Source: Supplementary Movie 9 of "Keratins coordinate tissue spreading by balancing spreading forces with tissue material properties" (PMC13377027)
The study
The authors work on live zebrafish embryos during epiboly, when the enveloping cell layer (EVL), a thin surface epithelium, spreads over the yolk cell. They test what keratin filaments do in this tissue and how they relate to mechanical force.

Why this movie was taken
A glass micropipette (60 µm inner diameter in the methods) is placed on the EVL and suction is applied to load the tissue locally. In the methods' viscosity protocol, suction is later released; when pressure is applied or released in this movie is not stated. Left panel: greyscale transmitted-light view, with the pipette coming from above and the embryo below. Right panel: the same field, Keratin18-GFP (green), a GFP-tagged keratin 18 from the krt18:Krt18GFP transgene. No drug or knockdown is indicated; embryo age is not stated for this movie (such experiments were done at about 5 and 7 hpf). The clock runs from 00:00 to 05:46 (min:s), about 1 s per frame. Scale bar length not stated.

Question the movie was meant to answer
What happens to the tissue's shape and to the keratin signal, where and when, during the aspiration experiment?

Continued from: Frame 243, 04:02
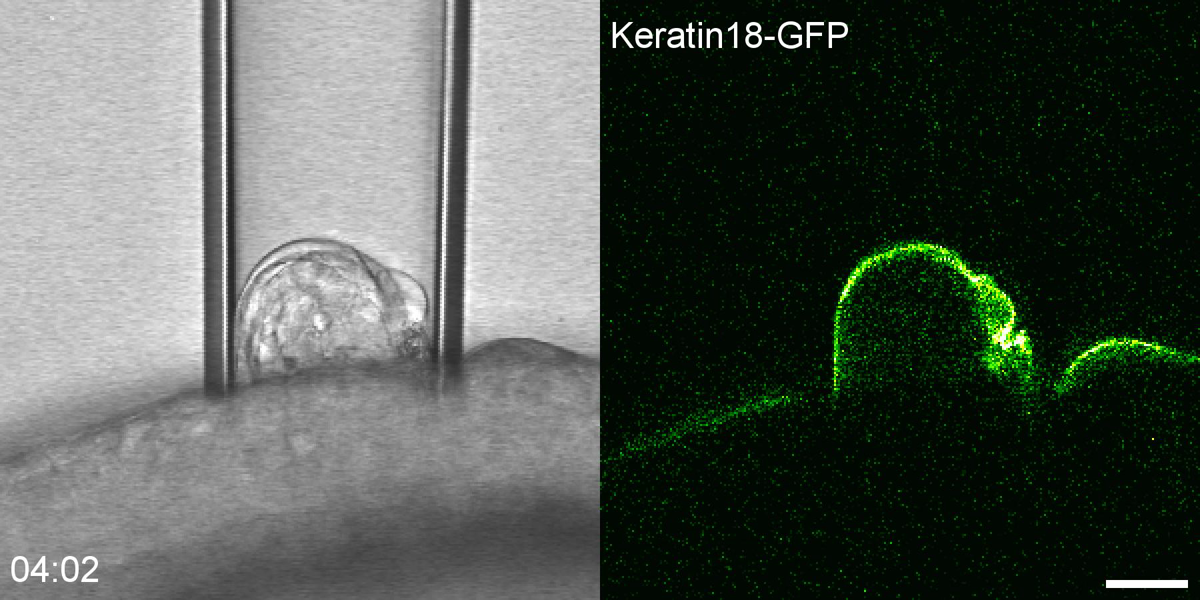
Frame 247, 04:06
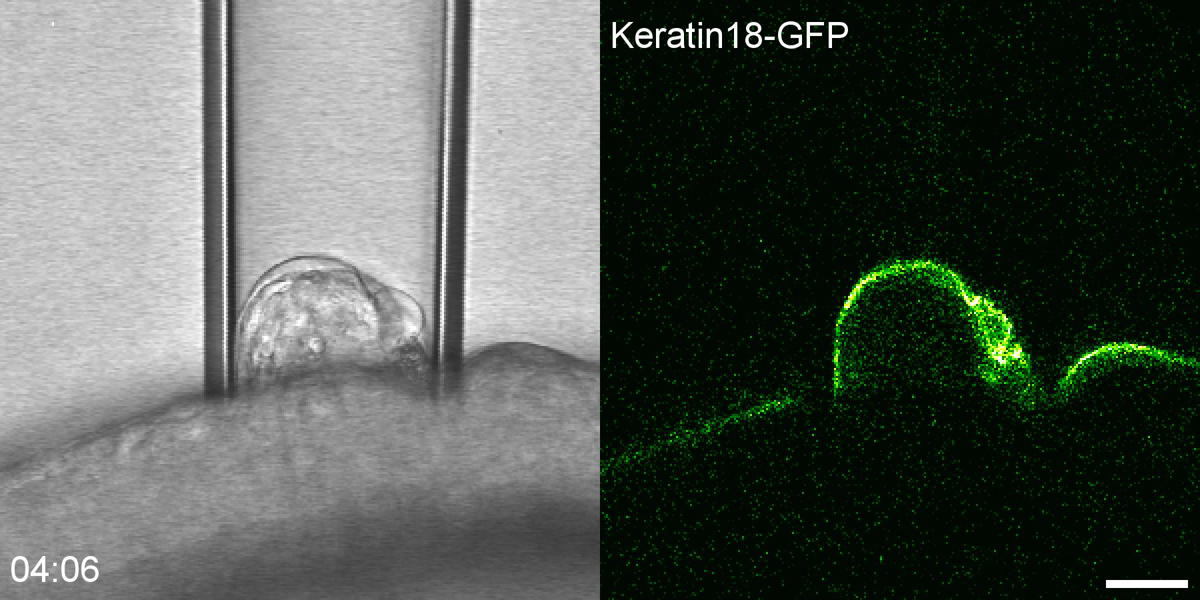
The aspirated EVL keeps recoiling, which supports suction having been released or reduced. The crown falls another 5 µm or so, to about 41 µm, at roughly 1.5 µm/s at first and nearer 1 µm/s by the end, against about 3 µm/s in the first two seconds. Such rapid slowing fits stored elastic tension being spent against viscous drag and wall friction, though pressure may still be changing. The bulge outside and the opposite flank each sink by only 1-2 µm, so the cap itself is still what mainly retracts.

The creased shoulder now descends about as far as the crown, so glass contact is not pinning it. The newer dent sharpens and the lobe below it shortens, as expected when a sheet loses tension faster than it can shed area. Keratin18-GFP brightens at this kink within about a second, too fast for synthesis and most likely from folding. Faint keratin signal now nearly bridges the rim gap on that side, supporting the view that the layer there was hidden rather than torn.

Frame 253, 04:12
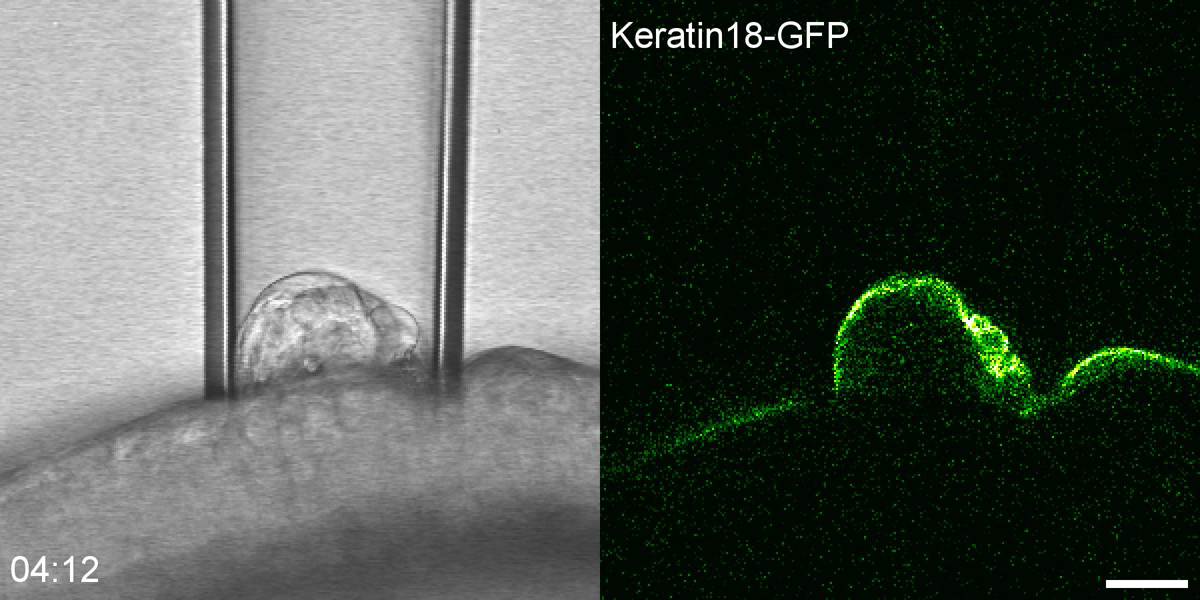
The aspirated EVL keeps sliding back toward the embryo, now at a nearly steady pace. The crown falls about 5 µm, to roughly 36 µm, averaging 0.8 µm/s against about 1 µm/s just before, while the bulge outside sinks only about 1 µm. This gradual easing fits remaining tension in the EVL and deep cells working against viscous drag or friction at the glass, although slowly falling suction would look similar.

The creased shoulder descends as far as the crown, so the fold travels with the cap rather than opening out. Keratin18-GFP stays concentrated there and outlines a small loop, which supports a doubled, buckled sheet over newly bundled keratin as the main source of the brightness. The crown and opposite flank stay continuous without clear brightening, so shortening has not visibly concentrated keratin there. Beside the rim, the signal now joins the cap to the outside bulge, strengthening the case that this gap was not a tear.

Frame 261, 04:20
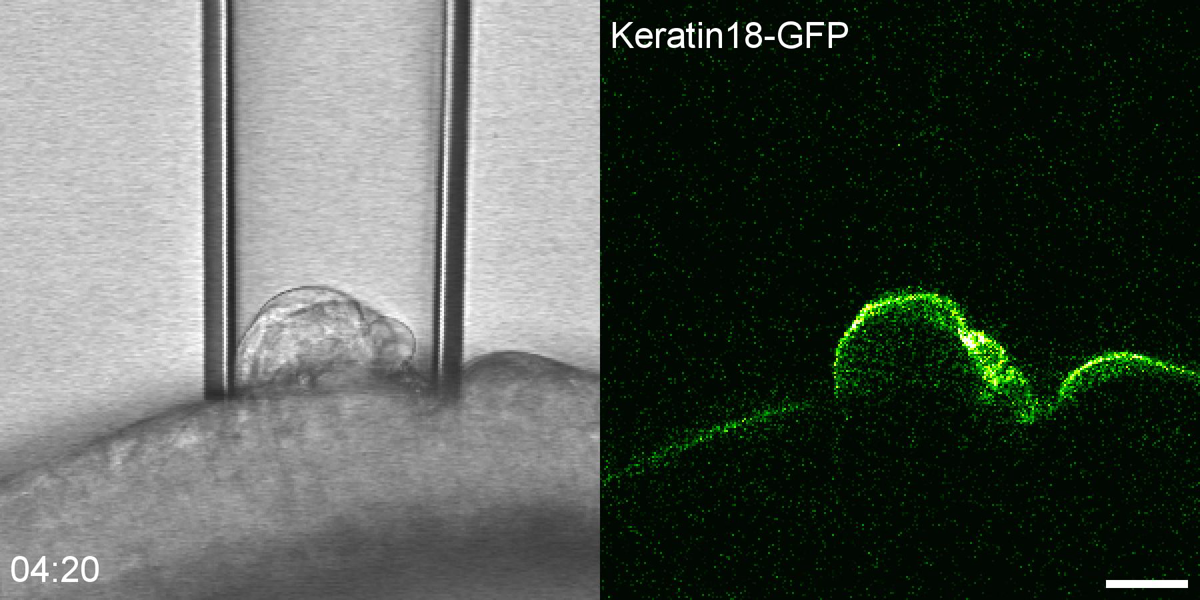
The aspirated EVL keeps recoiling, but more slowly. The crown sinks about 4 µm, to roughly 32 µm, at near 0.5 µm/s against 0.8 µm/s before. The bulge outside settles only 1-1.5 µm, so the cap is still what shortens. This progressive decay fits elastic tension in the EVL and deep cells running down against tissue viscosity and wall friction, though a gradual fall in suction would look similar. The cap is now back at about the height it had around 00:11, but it is asymmetric and folded: the tissue does not simply retrace its loading path.

The kink beside the crown drops about 5 µm while the foot of the fold near the rim barely moves, so the doubled sheet is squeezed together. Its small keratin loop becomes more compact, which again favours crowding of existing Keratin18-GFP over new bundling. The crown and opposite flank remain continuous, with brightness changes no larger than frame-to-frame flicker, so unloading has not visibly dismantled the network.

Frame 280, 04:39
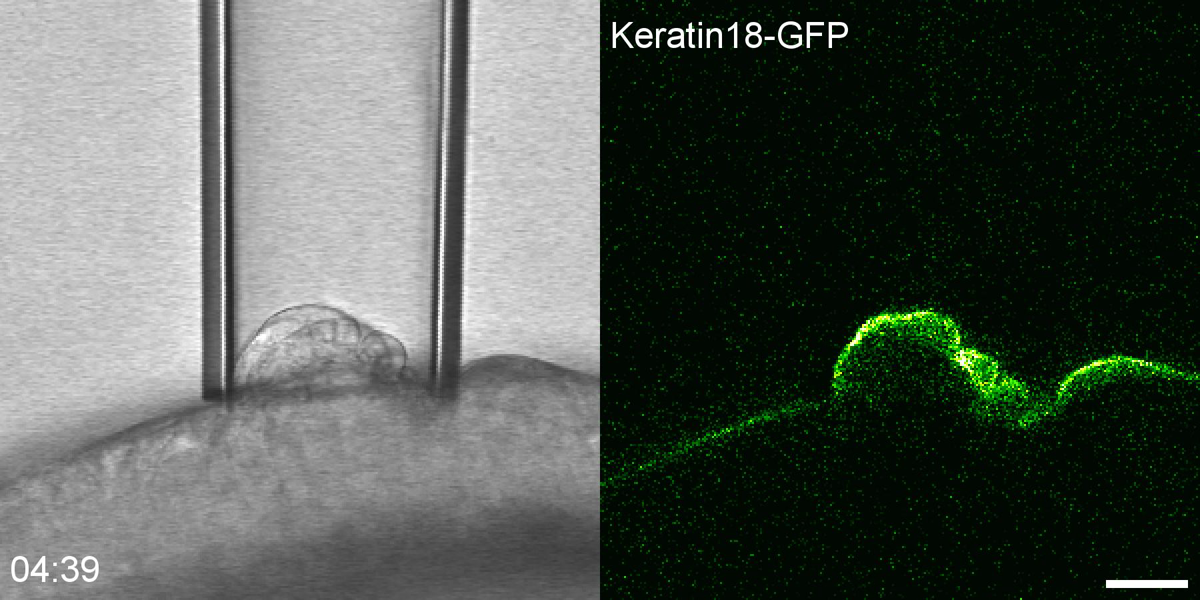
The aspirated EVL is still relaxing, but it has entered a slow tail. The crown sinks about 5 µm, to roughly 27 µm, at a fairly even 0.25-0.3 µm/s, against about 0.5 µm/s before. The bulge outside settles by only 1-1.5 µm. Much of the fast elastic recoil therefore seems spent, leaving weak residual tension to pull EVL and deep cells back against internal viscosity and wall friction. Some of the remaining height is probably viscous deformation, but continuing recoil means it cannot yet be called permanent.

The kink descends with the crown while the fold's foot barely moves, crumpling the sheet between them. Keratin18-GFP there forms a chain of small rounded loops. Transmitted light also shows rounded lobes on this side, but their outlines lie some 4-6 µm outside the keratin, so they are not clearly the same structures: they may be folds in other planes, rounded EVL cells or keratin-poor blebs. Keratin stays strongest at the kink and continuous over the flattening crown, where its line brightens by about a fifth. That is what a slack, shortening sheet would do as it gathers its existing keratin, though curvature may contribute. The network persists without clear loss.

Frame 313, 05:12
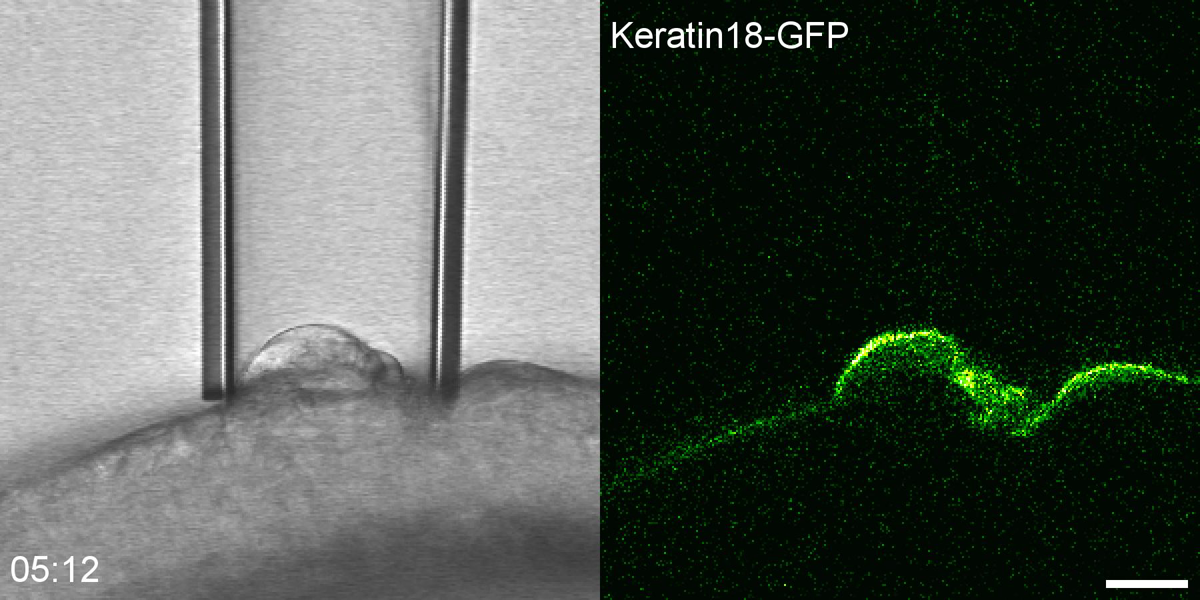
The aspirated EVL is still relaxing, and its recoil keeps slowing. The crown sinks about 6 µm, to roughly 22 µm, at a fairly steady 0.15-0.2 µm/s, while the bulge outside settles by only 1-2 µm. The cap is back at its height of about 00:04, but over a minute of recoil has not undone what loading did in seconds. This fits weak residual tension pulling against viscous deformation, with trapped folds and wall friction probably also holding the tissue.

The kink descends with the crown, and the fold's foot now sinks 2-3 µm too. The overhang beside the crown opens into a slope, while the lobes below lose their distinct outlines and compact into a hazy mass. Keratin18-GFP spreads through this mass and is less sharply peaked at the kink, consistent with crumpled, tilted EVL; stable keratin bundling there is not demonstrated. The crown and opposite flank stay continuous and bright, with no sign of network loss.

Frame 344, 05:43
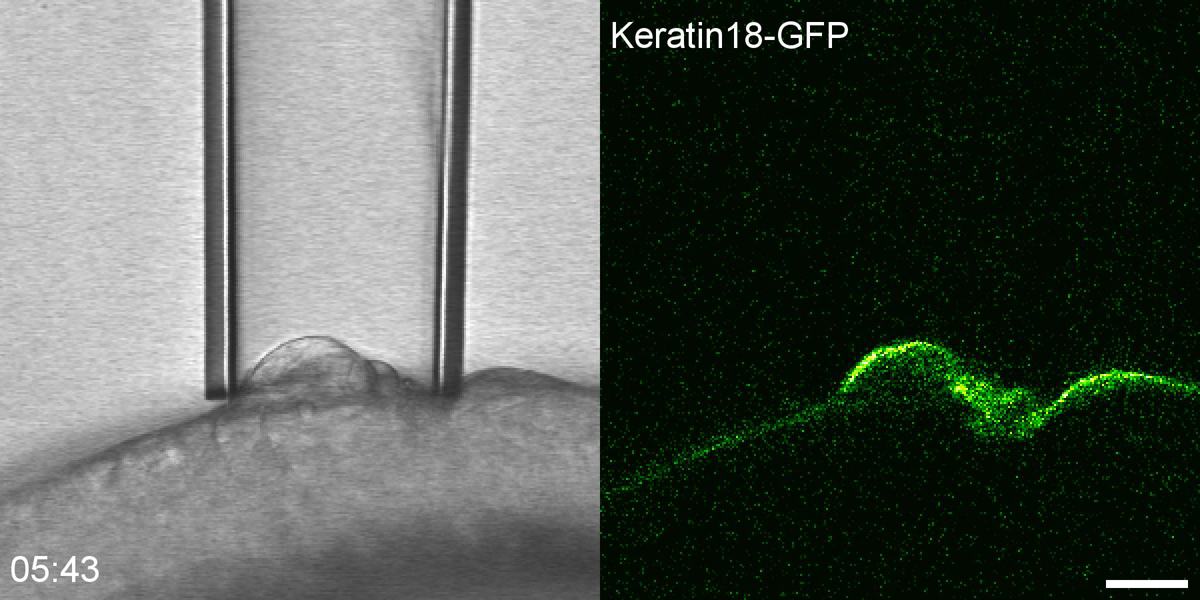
The aspirated EVL is close to the end of its recoil but has not returned to its starting shape. The crown sinks about 3-4 µm, to roughly 18 µm, at near 0.1 µm/s. The bulge outside sinks more than 2 µm and the opposite flank about 2 µm in the same time, so much of this descent is now shared settling of cap and neighbouring tissue, with little further shortening of the cap itself. The dome and folded shoulder left more than a minute and a half after recoil began fit viscous deformation of EVL and deep cells, plus crumpled surface that has not flattened, though weak residual suction cannot be excluded. The pipette trembles briefly three times between 05:35 and 05:38, probably from handling, without freeing the folds.

Keratin18-GFP stays continuous over the crown and hazy in the compacted fold. The outside bulge is still nearly four times as bright as the opposite flank, although before suction the two differed by only about a third, and it is about half again as bright as when it stood at this height on the way up. The crown also remains bright although most of the cap's height is gone. Curvature could explain part of this, but lasting keratin enrichment in and beside the loaded tissue is now somewhat more plausible.

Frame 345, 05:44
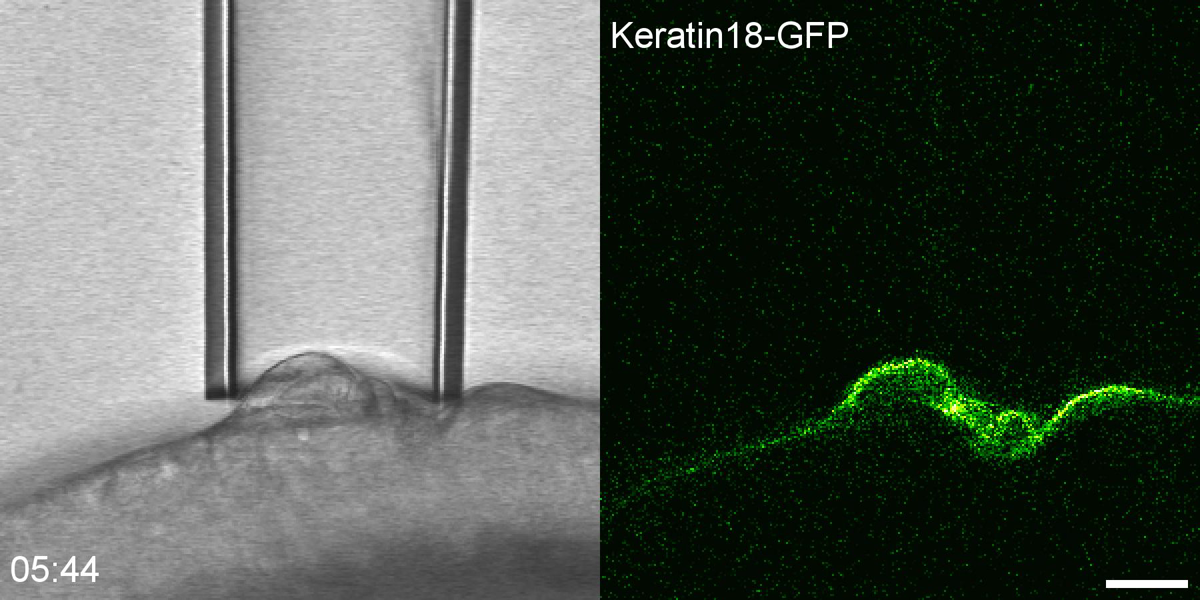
The embryo abruptly moves about 4 µm away from the pipette, so this is not another recoil step within the EVL. The crown and the outside bulge descend together in about a second, keeping their height difference. The opposite flank drops too, more near the rim than far from it, which suggests slight tilting. A gap opens beneath the rim on that side. Loss of residual suction, a small pressure pulse or pipette handling could all cause this.

The dome and folded shoulder survive this loosening, which weakens residual suction and wall grip as their main support. Persistent tissue deformation and trapped folds become more likely, although one second is too short to call the shape permanent.

Keratin18-GFP stays continuous. A small keratin ring now stands out in the fold, and more signal and internal contours appear within the dome, most likely because the tilt brings a different plane into view. The ring fits a crumpled EVL lobe or a rounded EVL cell rather than sudden filament assembly. The crown and outside bulge remain brighter than the far flank.

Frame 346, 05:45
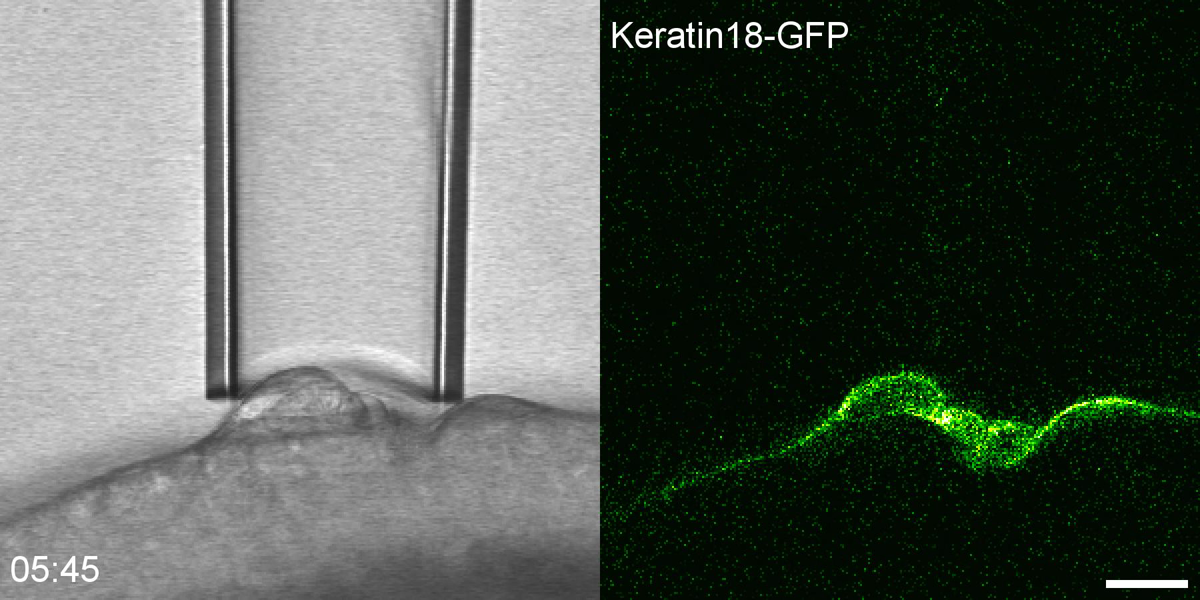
The embryo keeps backing away from the pipette as a largely coherent body. The crown and outside bulge drop another 4-5 µm and shift roughly 2-3 µm sideways together, and the opposite flank falls about as far. The dome now reaches only about 9 µm above the rim, but its height relative to the bulge changes by only 1-2 µm, so the embryo's movement, not EVL shortening, accounts for most of the loss. The dome and crumpled shoulder persist with a widening space around them, further favouring tissue deformation and trapped folds over grip by the glass. Relaxation over minutes remains possible.

Keratin18-GFP stays continuous across the dome and fold. It forms a broad band beneath the crown and the small ring blurs, changes within a second that fit tilt exposing more of the curved sheet, not keratin assembly. The flank line looks sharper, but its signal only returns to the level it had at 05:43. The outside bulge, now back at about the rim's height, is still roughly three and a half times as bright as the flank and about twice its own signal at that height when suction began. This keeps enrichment beside the loaded patch plausible, with tilt and curvature as the remaining rivals.

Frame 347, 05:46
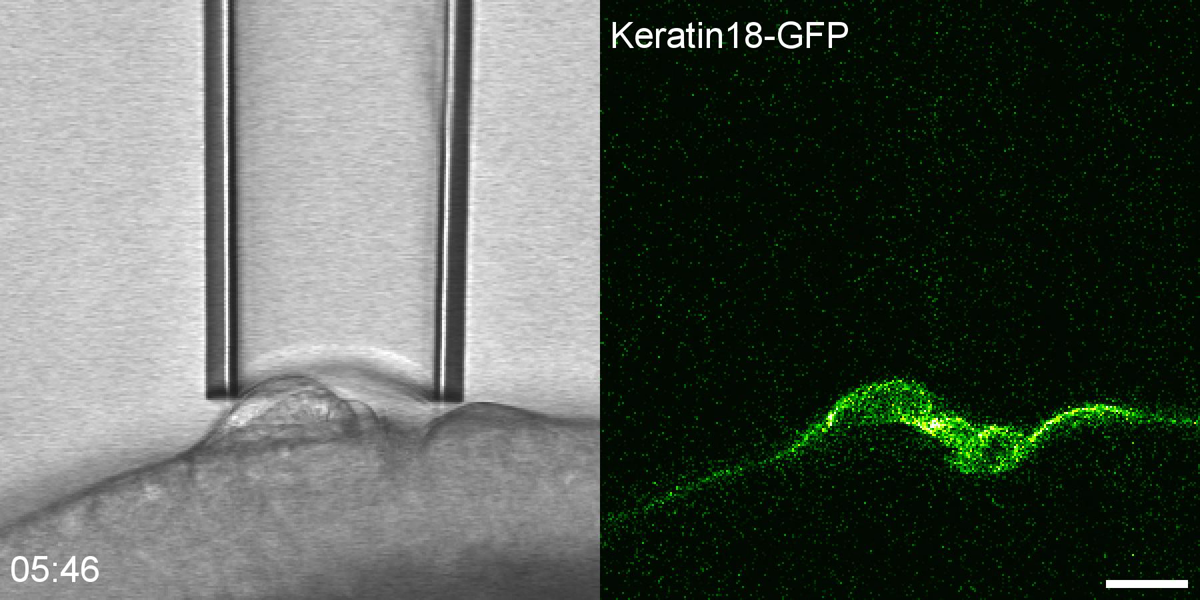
The embryo keeps backing off from the pipette, but more slowly, and the deformed EVL goes with it without springing flat. The crown drops another 2-3 µm and the outside bulge about 2 µm, both moving 3-4 µm sideways, so most of this is still whole-embryo motion. The dome stands only about 6 µm above the rim yet keeps most of its height over the bulge. Its survival with little glass contact favours viscous deformation plus trapped folds, though the movie ends too soon to call it permanent. The pale arc left behind in the mouth confirms it is optical.

Keratin18-GFP remains continuous, filling the dome as a broad band and again outlining a dark-centred ring in the fold, probably a rounded EVL cell or a crumpled loop. Overall, the previously loaded region ends brighter than the weak starting layer. Oblique view and folding explain part of this; keratin accumulation over minutes of loading is plausible, but this side view cannot prove it.

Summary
The EVL is a thin epithelium that must stretch over the yolk cell without losing cohesion. In other epithelia, keratin filaments linked through desmosomes stiffen sheets at large strain (PMC11525174). Here the EVL and underlying material, probably deep cells, behaved as a viscoelastic composite. The patch jumped 15-20 µm into the pipette at 00:03, then crept to about 40 µm by 00:30. It nearly stalled around 43 µm from 00:50 to 01:57, when one shoulder creased and the neighbouring EVL bulged. Slow creep, about 0.06-0.09 µm/s, then carried it to about 52 µm by 04:00. At 04:01 it began to recoil, most likely because suction was released or reduced: at about 3 µm/s for two seconds, 1 µm/s by 04:06 and about 0.1 µm/s by 05:43. About 10 µm of the descent by then was settling shared with the surrounding surface. This resembles the creep-and-recovery curves used to measure blastoderm viscosity (PMC8055543). Unloading crumpled the shoulder rather than flattening it. The embryo then backed away (05:44-05:46), still carrying a dome and fold. Keratin18-GFP showed no clear break throughout, lining the cap and concentrating in the fold.

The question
The movie answers the shape part clearly and the keratin part only partly. The EVL goes from a smooth curve (00:00) to a cap (00:30), becomes folded on one side (by 01:57), recoils (from 04:01) and remains deformed (05:46). Keratin18-GFP roughly doubles along the crown within two seconds of loading, too fast for synthesis and so mostly geometry. The crown then dims by about a quarter to a third up to 01:57, while the creased half of the cap gains about 60% in total signal between 00:30 and 04:00 and the other half stays level. The EVL outside the rim on the creased side brightens about 2.6-fold from 00:35 to 01:13 as it bulges. It stays that bright at 05:43 although the bulge has lost more than half its height, while the opposite flank ends about a quarter dimmer than it began. A general rise in detected signal is therefore excluded, and local keratin accumulation near the load is plausible. Folding, curvature and viewing angle also change the signal, and this side view cannot separate them; there is no unloaded control. In stretched cultured epithelia, keratin bundling took tens of minutes to hours (PMC13558057), which makes true bundling within this movie less certain.

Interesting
First, the EVL bulges and brightens outside the rim on one side only, from about 00:35, while the cap nearly stalls. This could be displaced fluid or deep cells, or local contraction. I am confident of the bulge, not its cause. Imaging myosin and a fluid tracer, with and without myosin inhibition, would help.

Second, the creased shoulder crumples into small keratin loops (04:39), and a dark-centred keratin ring appears (05:44-05:46). Clear lobes seen there in transmitted light lie outside the keratin, so they may be out-of-plane folds or keratin-poor blebs. The EVL may be buckling because it sheds area slowly, or cells may be rounding, blebbing or starting to extrude. Buckling seems likelier for the keratin folds, with moderate confidence. Membrane and nuclear markers in 3D, plus a death marker, would distinguish these.

Third, the dome survives with little glass contact, and its keratin persists. Tissue flow may have reset its resting shape, with keratin perhaps stabilising it; the latter is a guess. Longer recovery imaging in keratin-depleted and control embryos, with a membrane reference and FRAP of Keratin18-GFP, would test this.

